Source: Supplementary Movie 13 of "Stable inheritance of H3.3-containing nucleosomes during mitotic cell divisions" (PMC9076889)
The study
The authors tag the histones H3.1 and H3.3 with SNAP at their own genes in mouse embryonic stem cells, label the histones already present with a fluorescent dye, and follow that old (parental) pool in single living cells over the cell cycle, in normal cells and in cells with mutations in replication proteins or histone chaperones.

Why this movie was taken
It is one of a set comparing H3.3-SNAP in wild-type and mutant cells. These cells carry Mcm2-2A, a mutation in the histone-binding part of Mcm2, a subunit of the replicative helicase. Red is SNAP-TMR on H3.3: cells were labelled for 30 min, washed, and grown for at least 4 h before imaging, so H3.3 made after labelling is not seen. Single panel; each frame is a maximum projection of a z-series (3 µm steps, 21 µm depth). Frames were taken every 20 min in recordings of 16 h; the file has 37 frames and no printed clock. Scale bar 10 µm.

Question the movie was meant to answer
What happens over time to the amount and distribution of labelled old H3.3 in a cell with the Mcm2-2A mutation?

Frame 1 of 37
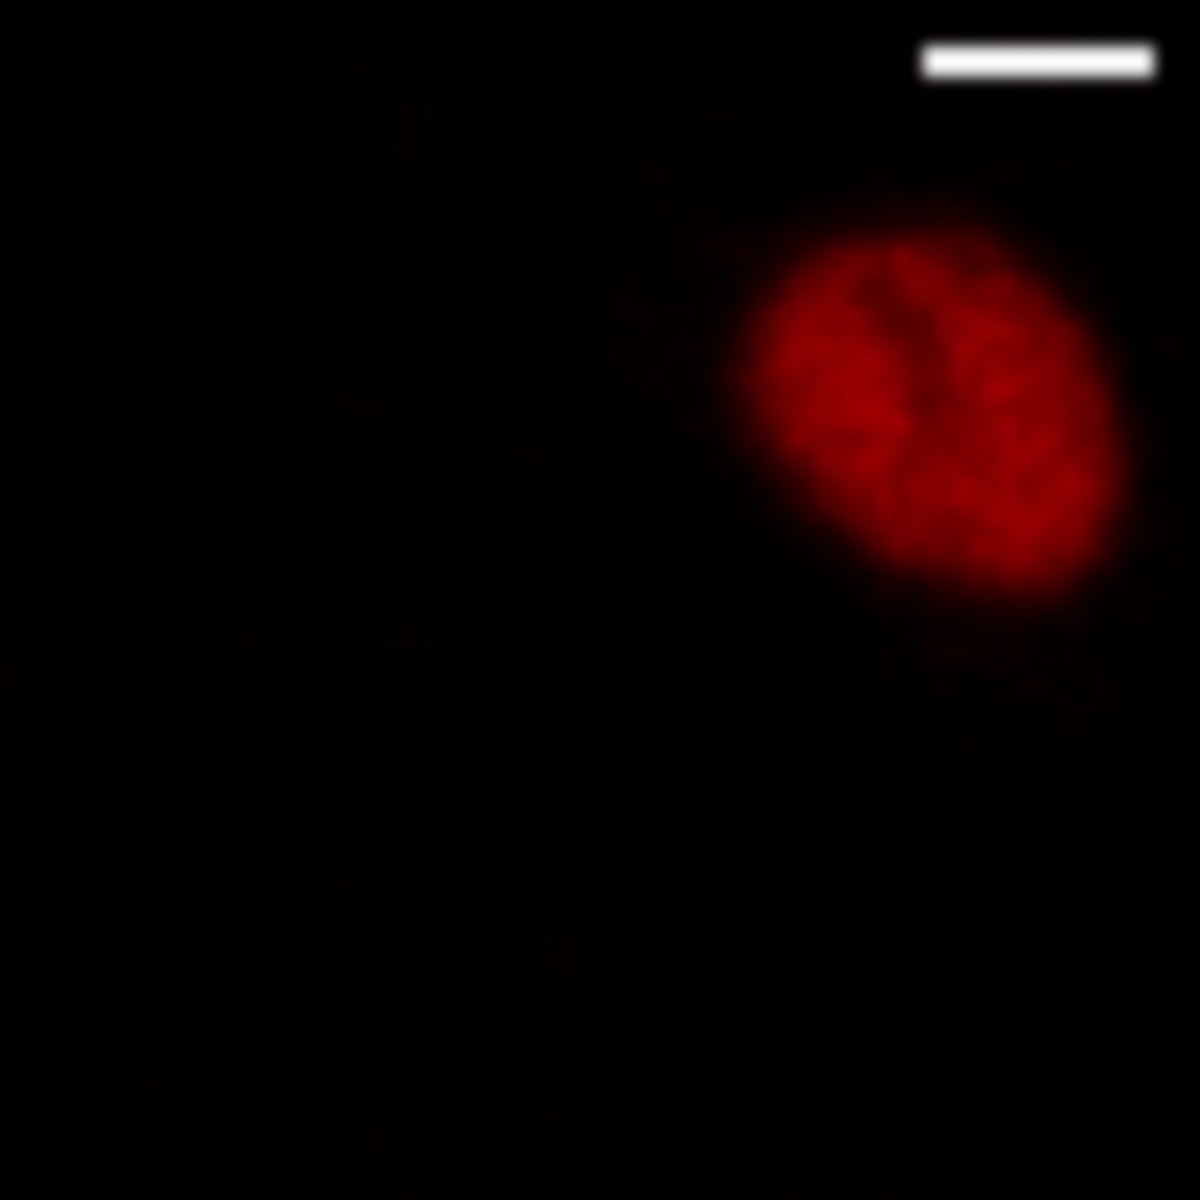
This mouse embryonic stem cell is in interphase, and its old H3.3 is packed into chromatin throughout one intact oval nucleus, with almost no labelled H3.3 in the cytoplasm. SNAP-TMR marks only H3.3 present at labelling, so the signal is a closed pool that can be kept, moved, diluted by division or lost, but not replenished. The signal is finely mottled and dips in an elongated cleft, probably a nucleolus, where chromatin is sparse; the projection through depth partly fills such gaps. The nucleus, roughly 13 by 18 µm, shows no condensed chromosomes, but one frame cannot separate G1, S or G2.

H3.3 is known to be deposited outside replication, by HIRA at active genes and by DAXX–ATRX at heterochromatin and telomeres, and transcription can evict it. At the replication fork, nucleosomes ahead of the helicase are disrupted, and Mcm2 binds the released parental H3–H4 and helps pass it mainly to the lagging strand. The Mcm2-2A mutation weakens that grip. In other work this biases old histones toward the leading strand, so they may be misplaced between sister chromatids without being lost. The movie tests whether this nucleus retains its old H3.3, and how daughters share it if the cell divides.

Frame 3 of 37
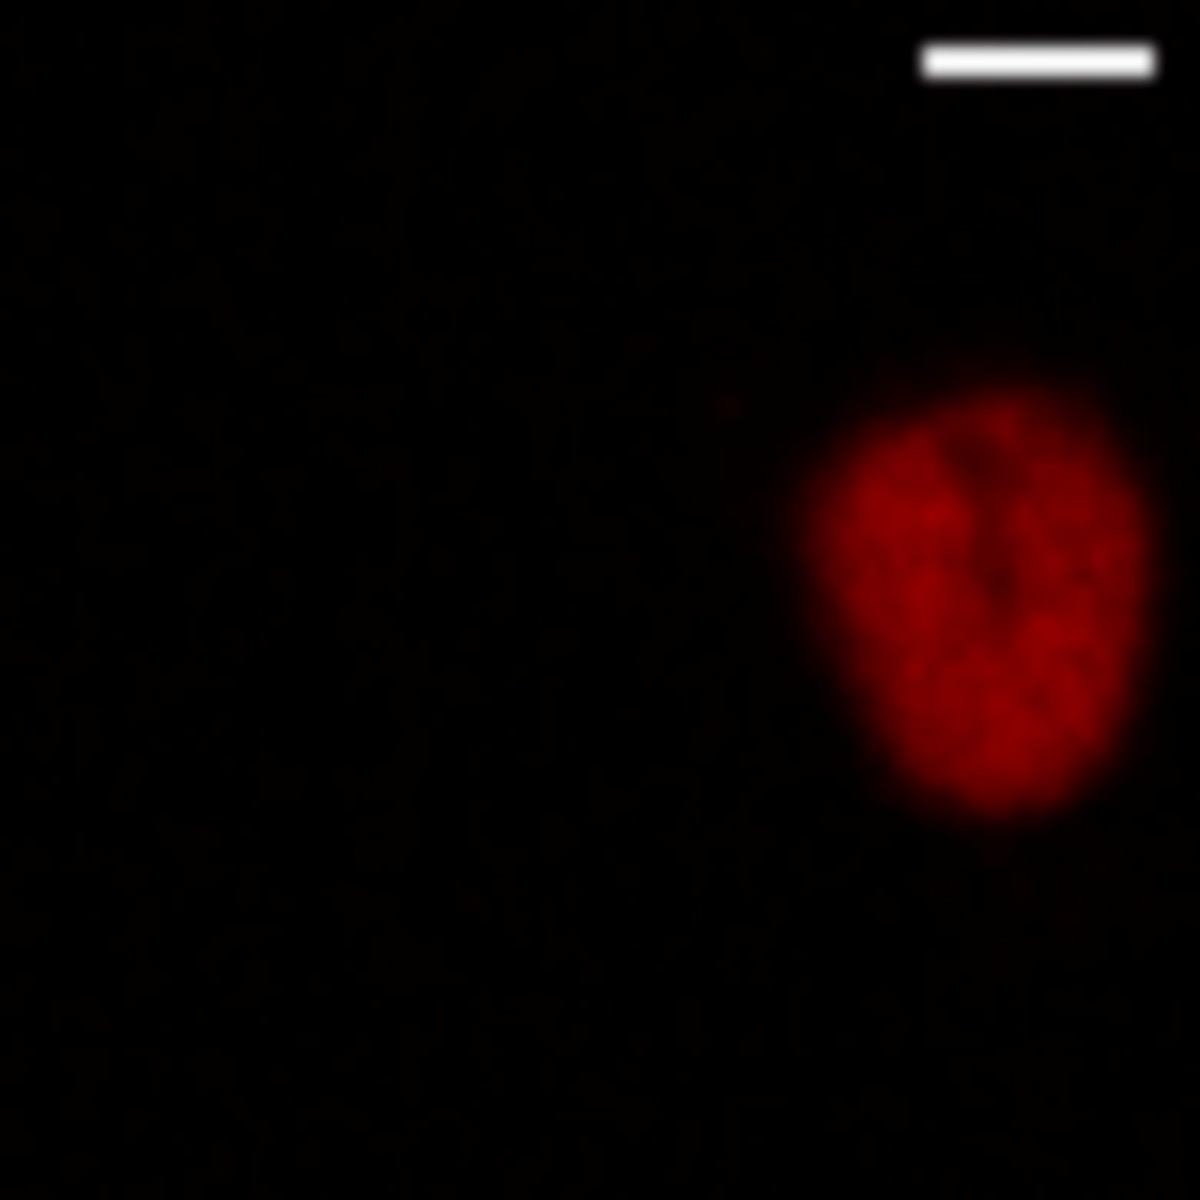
The cell is still in interphase and keeps its old H3.3 in chromatin while its nucleus travels and changes shape. Over about 40 minutes the nucleus moves roughly 8 µm, its long axis turns and one end tapers. Drift of the dish could contribute to the displacement, but not to the turning and reshaping, so the cytoskeleton is probably pulling or pushing on the nucleus as the cell moves or neighbouring unlabelled cells press on it.

The labelled H3.3 shows no clear drop and stays finely mottled across the nucleus, as expected for histones held in nucleosomes. The cleft turns along with the nucleus, so it is a lasting nuclear structure. It also runs close to the nuclear edge, where the outline is now slightly flattened; a fold of the nuclear envelope is therefore an alternative to a nucleolus. Nothing here tells us whether DNA is replicating, so the Mcm2 mutation's effect remains untested.

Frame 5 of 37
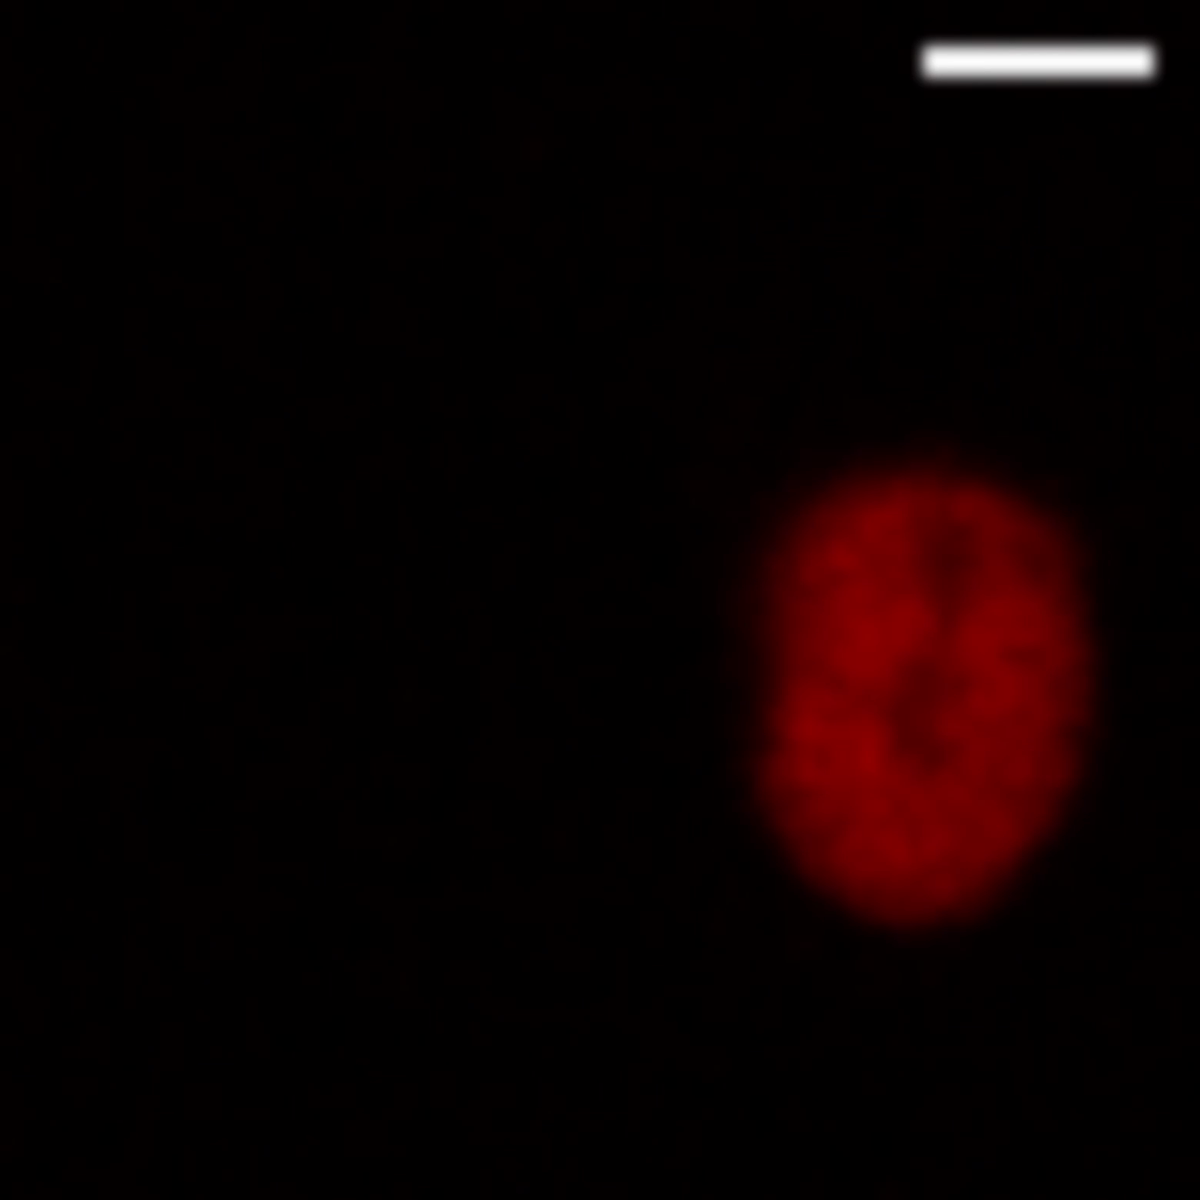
The cell remains in interphase and its chromatin still holds the old H3.3, while the nucleus recovers from its earlier deformation. The tapered outline has relaxed into a smooth oval about 14 by 20 µm, so the tapering was a temporary, probably mechanical, distortion and not a step toward division. The nucleus shifts about 5 µm, mostly in the last 20 minutes; cell movement or crowding could explain this, though dish drift cannot be excluded for a simple shift.

The H3.3-poor cleft now resolves into two patches, one near a nuclear pole and one more central, joined by a narrow waist. The interior patch makes nucleoli more likely than an envelope fold, although there is no nucleolar marker. The H3.3 signal may be slightly weaker, but bleaching or a change in nuclear height could account for that. No chromosomes have condensed, and S phase cannot be recognised from this label, so any effect of Mcm2-2A remains unseen.

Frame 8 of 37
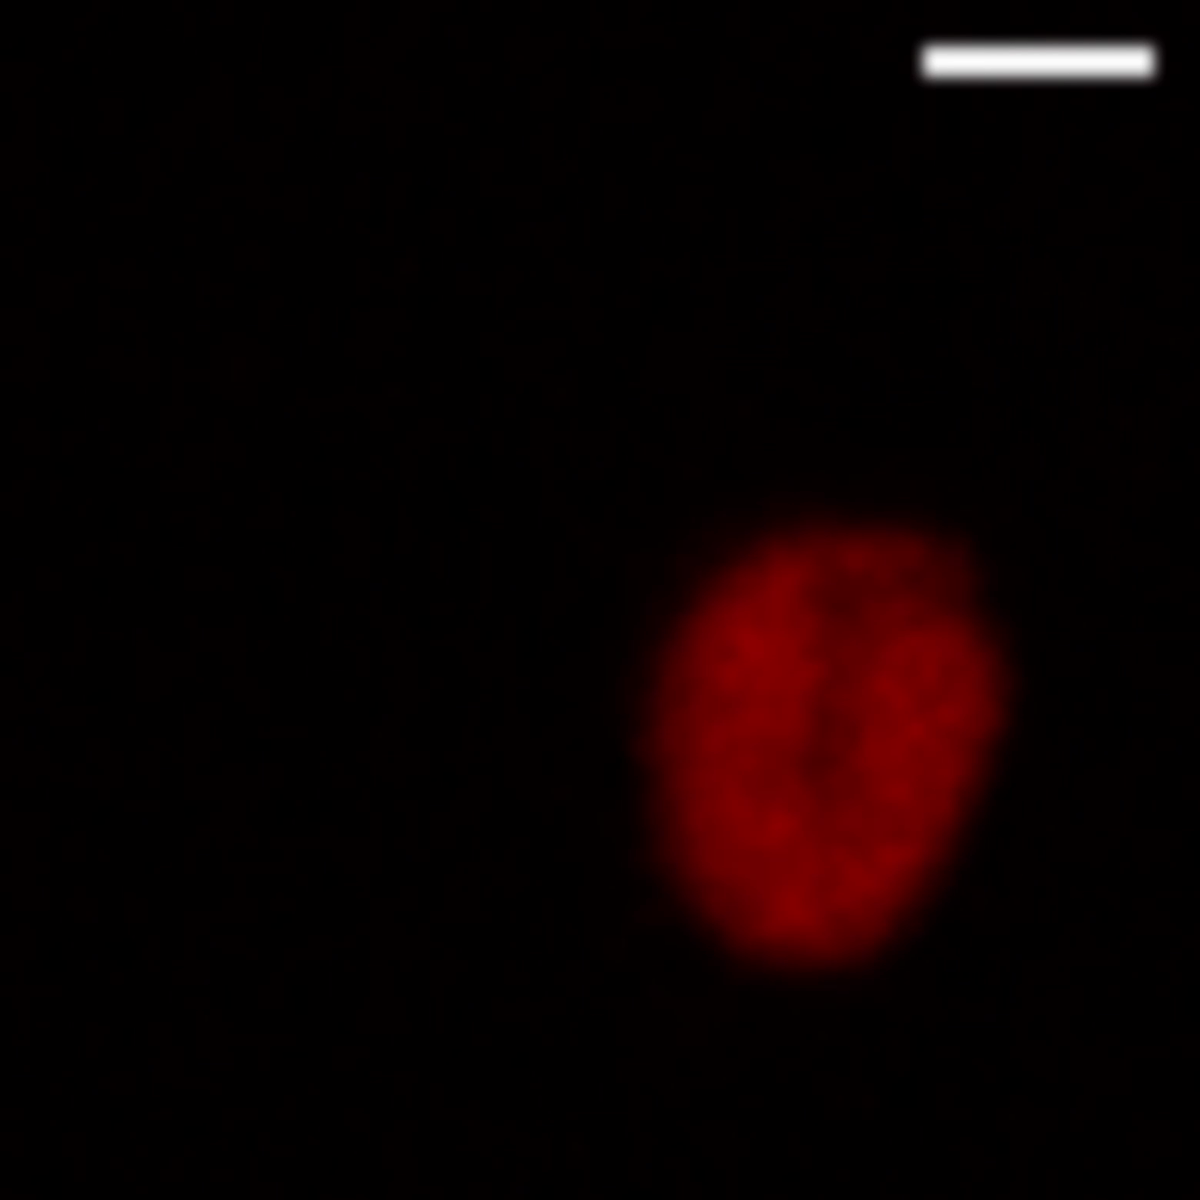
The cell stays in interphase and its chromatin keeps the old H3.3 through another hour, while the nucleus is again being reshaped. It moves about 5 µm, with the largest step in the last 20 minutes, and becomes broader at one end, with a small, weakly labelled shoulder there. The shoulder is probably a thin or chromatin-poor part of the nucleus, bent by cytoskeletal or neighbour forces. The H3.3-poor zone persists but its two patches shift and blend into a narrow channel. Nucleoli still fit best, although nuclear rotation seen in projection, or a fold, could also change their outline.

The H3.3 signal shows no clear drop, so there is no sign of wholesale loss. Embryonic stem cells are known to spend most of their cycle in S phase, so forks may well be running. Even so, if Mcm2-2A sends old histones to the wrong sister strand, both sisters still lie in this nucleus, and its total signal would not change. Any such bias is far too fine to resolve here.

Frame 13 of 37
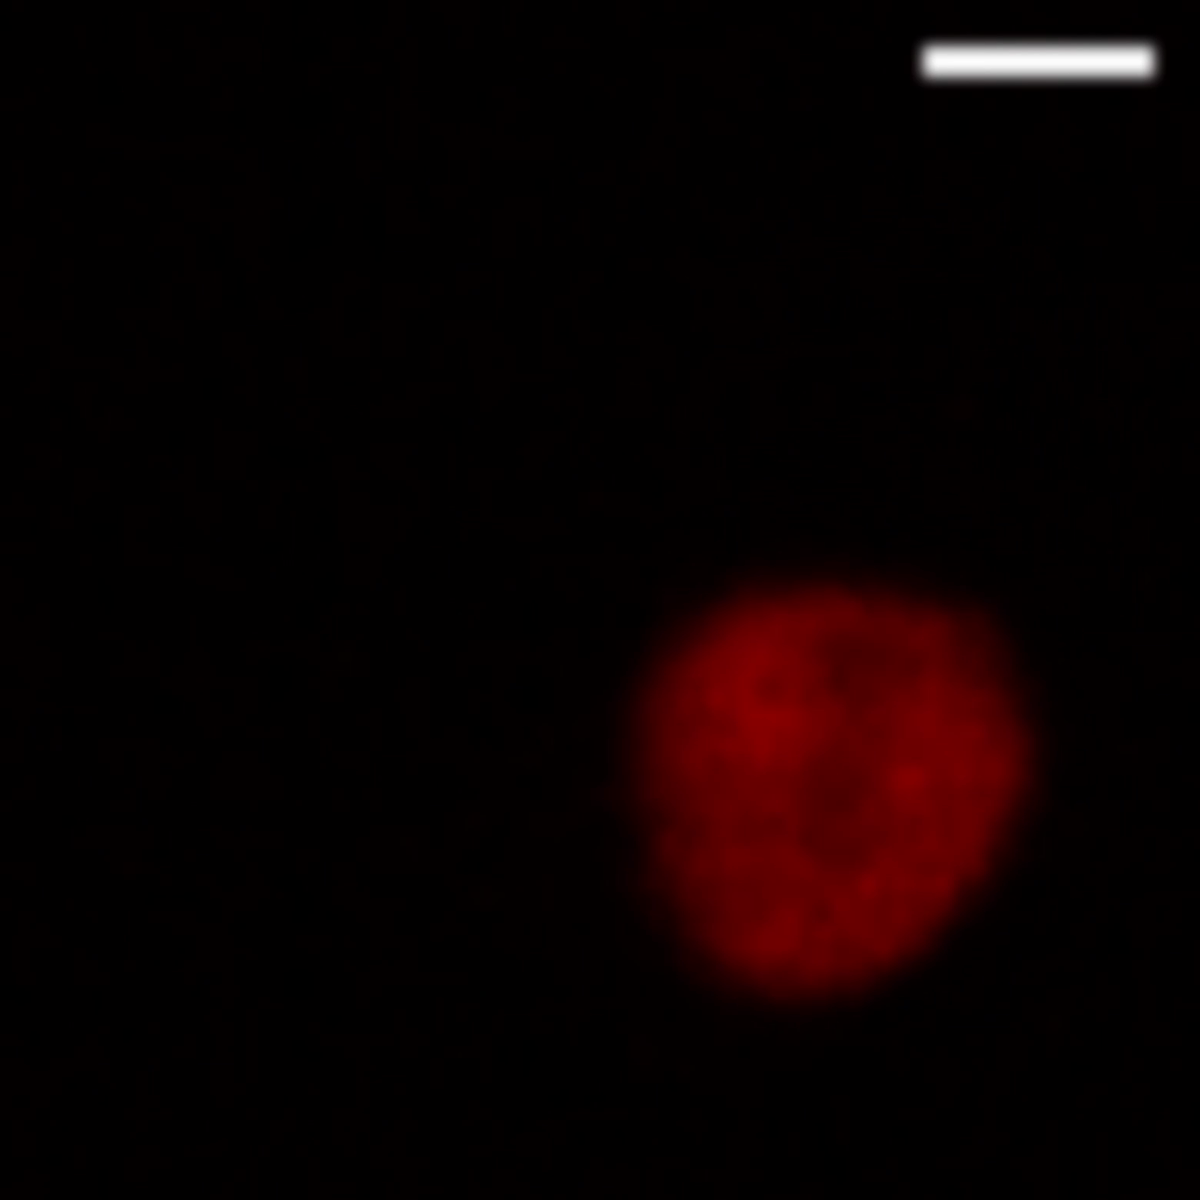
The cell stays in interphase for another 100 minutes, now four hours into the movie, and its nucleus rounds up and spreads while its old H3.3 remains in chromatin. The nucleus goes from about 14 by 19 µm to about 16 by 18 µm and shifts only around 2 µm overall, so the forces deforming it have probably eased or become more even. Its outline gains only about 6% in this interval, but it is now about a fifth larger than at the start. Nuclear growth through S and G2 could do this, although flattening onto the dish would look the same.

The H3.3-poor channel separates again into a patch near one pole and a broader interior one. Their return after repeated reshaping favours nucleoli over a transient fold.

The H3.3 signal has weakened by about 9% since the previous note and by about a fifth since the start. Brightness times area is nevertheless within about 5% of its starting value, so most of the dimming fits the same pool spread over a wider nucleus. Slight bleaching or eviction during transcription could lie beneath it, but nothing here implicates Mcm2-2A. No chromosomes have condensed, so the sharing of old H3.3 between daughters is still untested.

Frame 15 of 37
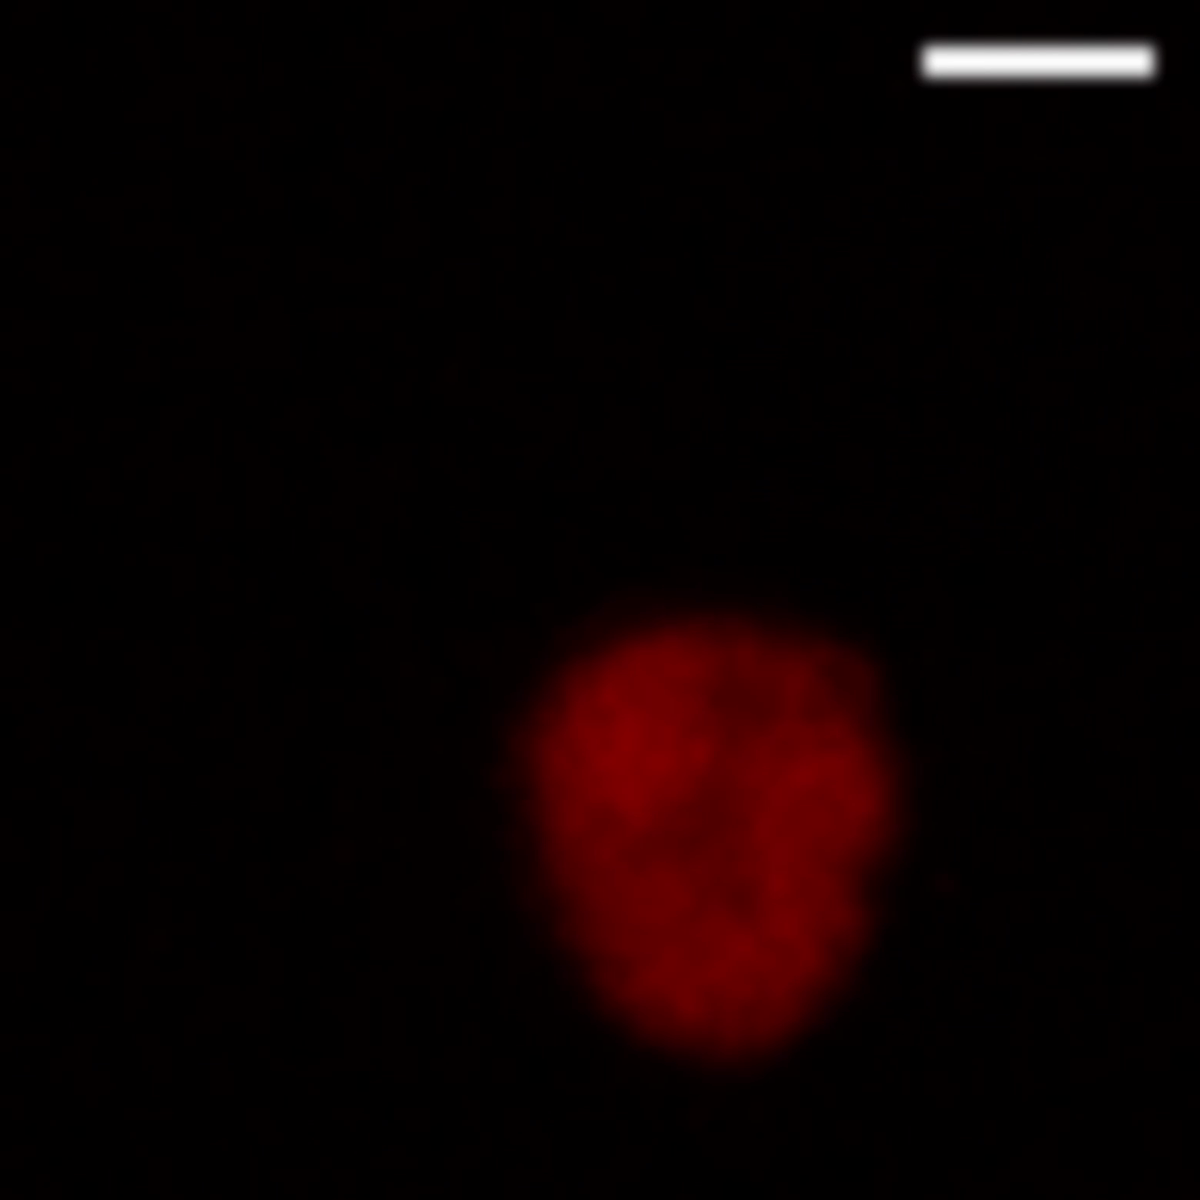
The cell is still in interphase, and after its calmer spell its nucleus is being moved and squeezed again while the old H3.3 stays in chromatin. The nucleus shifts about 2 µm in the first 20 minutes, then changes direction and travels about 6–7 µm in the next 20. It also narrows toward one end, to roughly 16 by 19 µm, with a shallow dent along one flank. Uneven pressure from unlabelled neighbours or the cell's own cytoskeleton probably shapes it, although dish drift could account for some of the shift. The rounding seen earlier was therefore a pause, not the start of mitosis.

The H3.3-poor patch near the pole persists, while the interior one becomes more diffuse, probably because nucleoli are being reshaped or tilted in projection. The few brighter H3.3 spots fade into a smoother texture, but a small focus change could do that. The overall signal does not clearly fall further, which argues against a steady, rapid loss of old H3.3 in this mutant cell.

